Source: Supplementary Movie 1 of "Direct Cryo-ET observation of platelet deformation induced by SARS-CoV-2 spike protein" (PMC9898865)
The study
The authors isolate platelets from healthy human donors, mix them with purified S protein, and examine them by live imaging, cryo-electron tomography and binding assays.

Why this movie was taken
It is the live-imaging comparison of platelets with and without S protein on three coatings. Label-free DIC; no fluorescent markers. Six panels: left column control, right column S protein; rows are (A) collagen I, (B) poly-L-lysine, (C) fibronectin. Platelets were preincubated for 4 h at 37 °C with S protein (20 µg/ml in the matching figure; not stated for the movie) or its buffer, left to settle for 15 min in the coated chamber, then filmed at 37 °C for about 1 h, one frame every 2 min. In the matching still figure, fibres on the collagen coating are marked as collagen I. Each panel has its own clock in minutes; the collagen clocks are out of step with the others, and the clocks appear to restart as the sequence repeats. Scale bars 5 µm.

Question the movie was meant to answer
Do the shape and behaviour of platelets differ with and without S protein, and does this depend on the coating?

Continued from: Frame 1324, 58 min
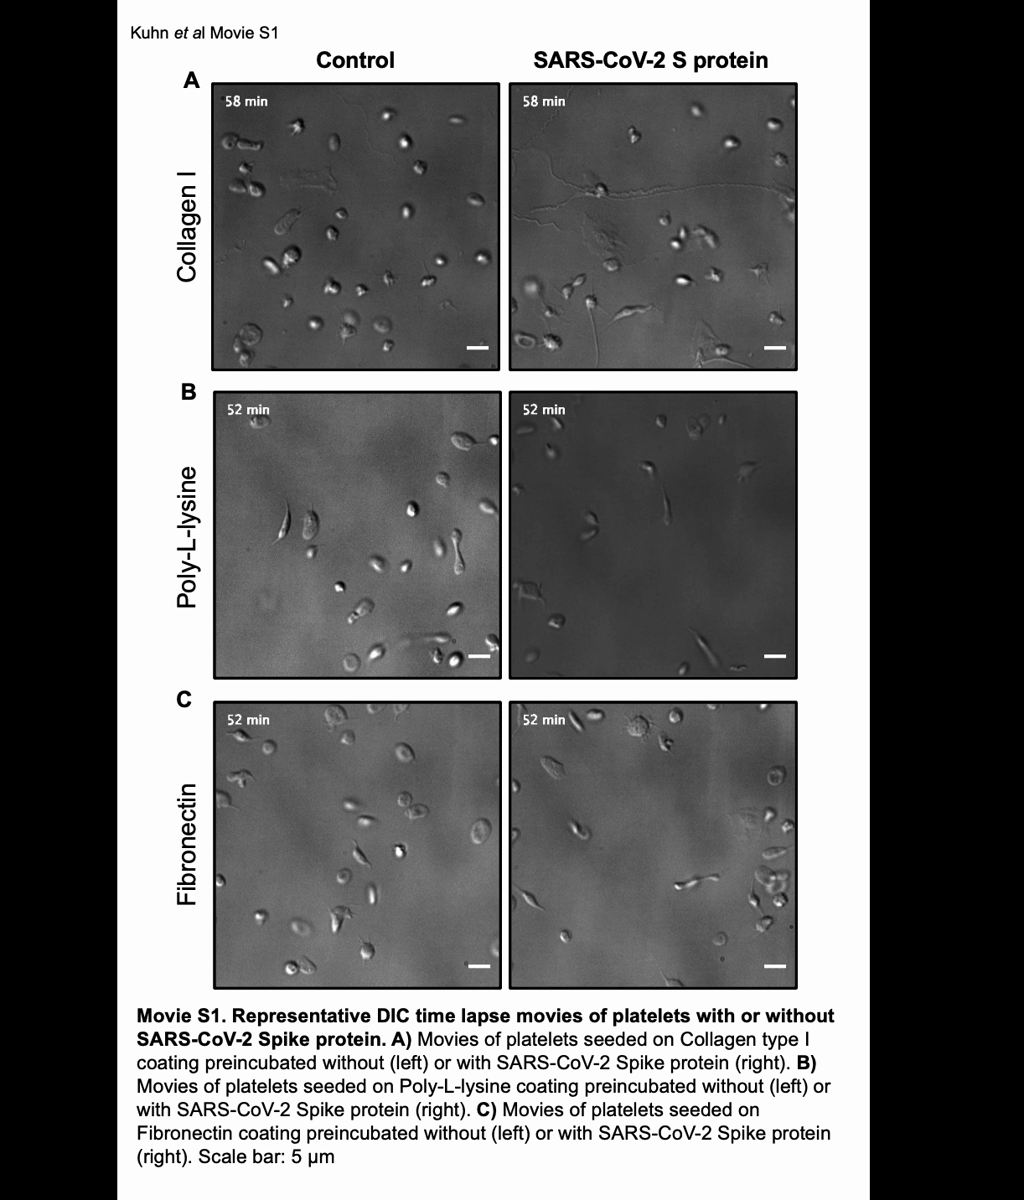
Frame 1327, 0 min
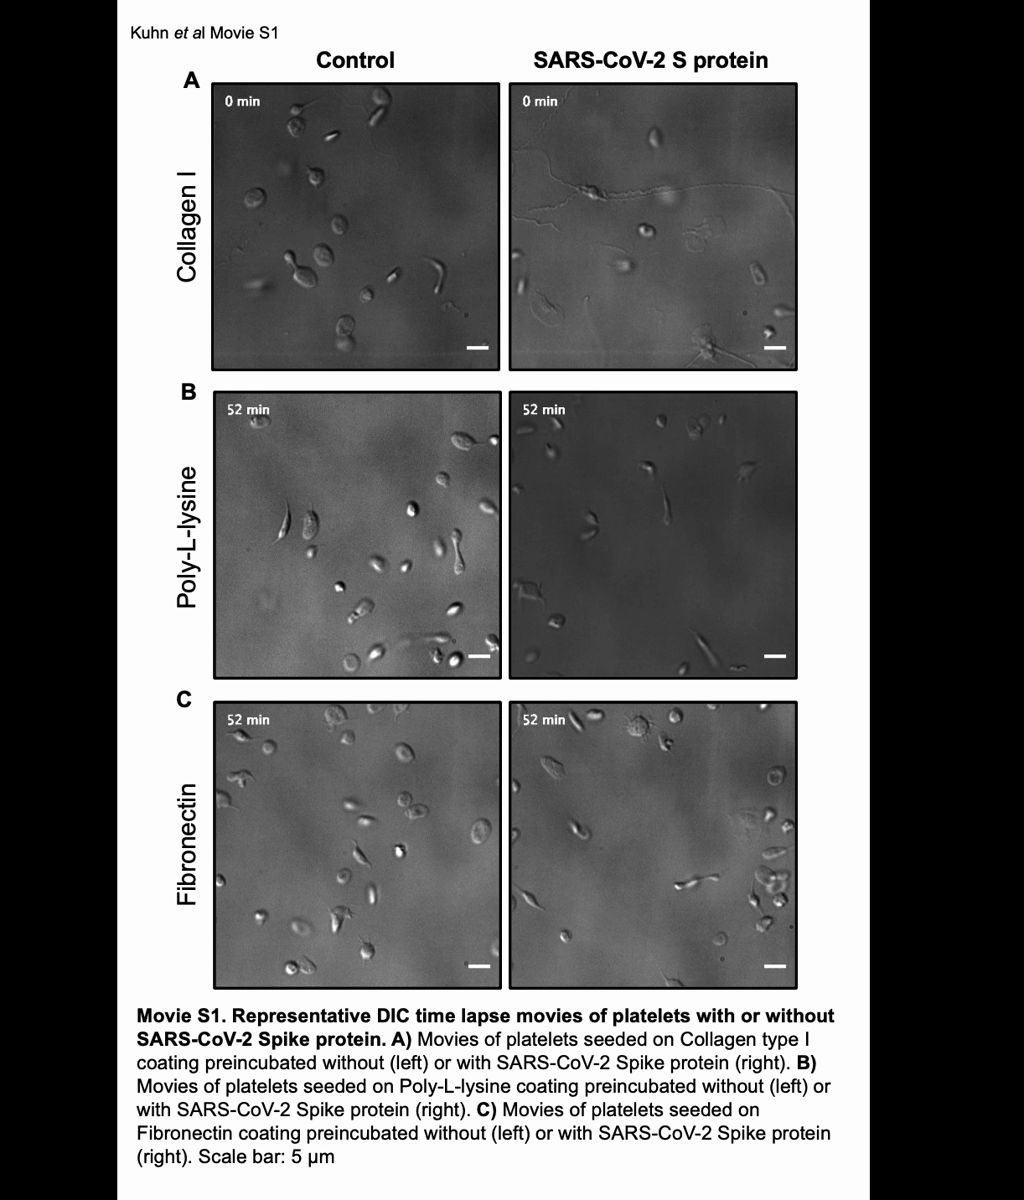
The platelets on collagen have not returned to rest: that sequence restarts at 0 min, and the poly-L-lysine and fibronectin cells are unchanged at 52 min. The useful comparison is again between the start and end at fixed sites.

With S protein, the platelet at the lower fibre junction already has a knotted centre and thin, rounded margin at 0 min, so its activation probably began during settling. By 58 min the margin is a pointed sheet and a raised body lies beside it. The raised body is a second platelet, nearby at 28 min and held at the junction from 30 min. The thick fibre there, straight at 0 min, is bowed at 58 min, so attached platelets have probably pulled on it. On the long fibre, the low, irregular body at the branch point likewise gains a rounded body from about 16 to 18 min. Adherent platelets, once activated, can release ADP and thromboxane that recruit others, but that signal is not shown here.

A tiny looped remnant among the control cells keeps its place and form throughout, so the neighbouring change from smooth to spiky platelets is not caused by field drift.

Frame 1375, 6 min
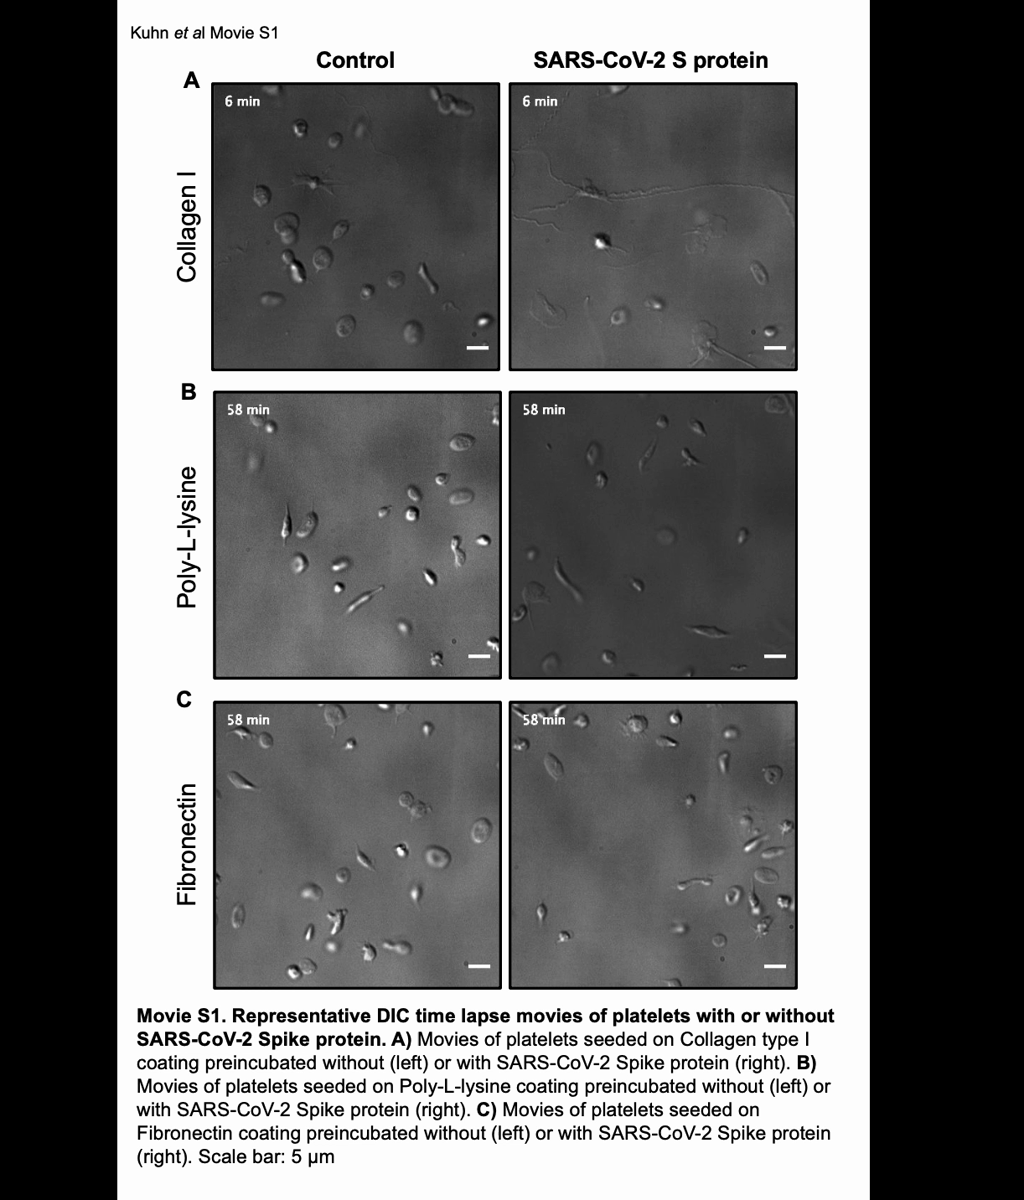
A loosely held platelet, not the spreading cell beneath it, explains a brief shape change on collagen with S protein. The thin, folded sheet is bare at 0 and 2 min, has a rounded body over it at 4 min and is bare again at 6 min. Nearby, a platelet held at one place looks round at 2 min, rod-like at 4 min and compact at 6 min, as a disc tipping on a small contact would. The thin strand beside it already lies there at 0 min, before the platelet arrives, so it is probably a collagen fibre that caught the cell rather than a membrane tether.

The control curved platelet shortens at 2 min, arches again at 4 min and straightens at 6 min, which fits a flexible body with shifting contacts.

On poly-L-lysine, the control dumbbell shortens step by step, about 11 µm at 52 min, 10 µm at 54 min, 9 µm at 56 min and 8 µm at 58 min. Its oval neighbour curves further into a crescent over the same time, while the spindle changes little. Gradual cytoskeletal tension, acting more strongly in some cells than others, fits better than one sudden release.

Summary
Platelets keep a disc shape with a microtubule marginal band and an actin skeleton, and they remodel it when surface receptors signal. On collagen, where GPVI and α2β1 are the known receptors, mostly smooth control platelets at 0 min activate one by one. One is spiky by 2 min, extends long processes by 6 min and is a thin sheet by about 14 min that still holds at 58 min. Others turn compact and spiky between 10 and 58 min. Platelets with S protein follow a similar course; some already flattened at 0 min later shrink.

On poly-L-lysine, S-protein platelets are few and compact at 0 min, but elongated ones are present from 10 min, and a beaded strand about 35 µm long drifts past at 20 to 26 min. One S-protein platelet elongates in place to about 11 µm by 38 min. A control does much the same, and a control dumbbell is present from 24 min. On fibronectin, long, wavy S-protein platelets are present from 0 min; a dumbbell first seen at about 2 min becomes held at both ends at 20 min. Both dumbbells shorten late. Platelets keep arriving and leaving throughout.

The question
The movie answers partly. On fibronectin at 0 to 6 min, several S-protein platelets are elongated, beaded or tailed while most controls are compact. On poly-L-lysine, long or beaded S-protein platelets are present from 10 min, and none comparable is seen in the control before 24 min. The longest S-protein strands, about 35 µm on poly-L-lysine and 23 µm on fibronectin, exceed the control dumbbell at 13 µm. Shape therefore appears to differ on these coatings, in how early, how often and how far platelets elongate. On collagen, both conditions become spiky or flattened, so any S-protein effect is masked or small, and fibres confuse the outlines. Controls elongate too, forming a tail on fibronectin by 8 min and a spindle on poly-L-lysine by about 38 min. With one field per condition, constant exchange and deformation before filming, neither frequency nor coating dependence can be established without counts from more fields.

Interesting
1. The S-protein strands on poly-L-lysine (20 to 26 min) and fibronectin (14 to 18 min) arrive already formed with several swellings, like the beads-on-a-string preplatelets known from platelet production [PMC7614665]. S protein might promote microtubule-driven elongation, platelets may have joined, or preplatelets may have been in the preparation. Confidence in the cause is low. Live tubulin and two-colour membrane labelling, with nocodazole, would separate these.

2. Dumbbells shorten late with and without S protein. The control on poly-L-lysine goes slowly from about 13 µm at 28 min to 11 µm at 52 min, then to 8 µm by 58 min; the S-protein one on fibronectin holds 14 to 15 µm until 46 min and is about 7 µm at 60 min. Tension in the bridge may overcome the microtubules, or contacts may release. I am confident of the shortening, not its cause. Blebbistatin, microtubule stabilisation and interference reflection imaging of contacts would test this.

3. Control platelets on the same collagen activate at very different times: one is spiky by 2 min, one changes from smooth to spiky between 8 and 10 min, and one stays round until about 24 min and is spiky by 28 min. Each change is quick once it starts, which suggests a threshold. They may differ in GPVI level, age or fibre contact. Confidence is moderate: each is seen at one site in successive frames, but exchange between frames cannot be excluded. Calcium imaging with GPVI and age markers would test this; apyrase plus aspirin would test help from released ADP and thromboxane.

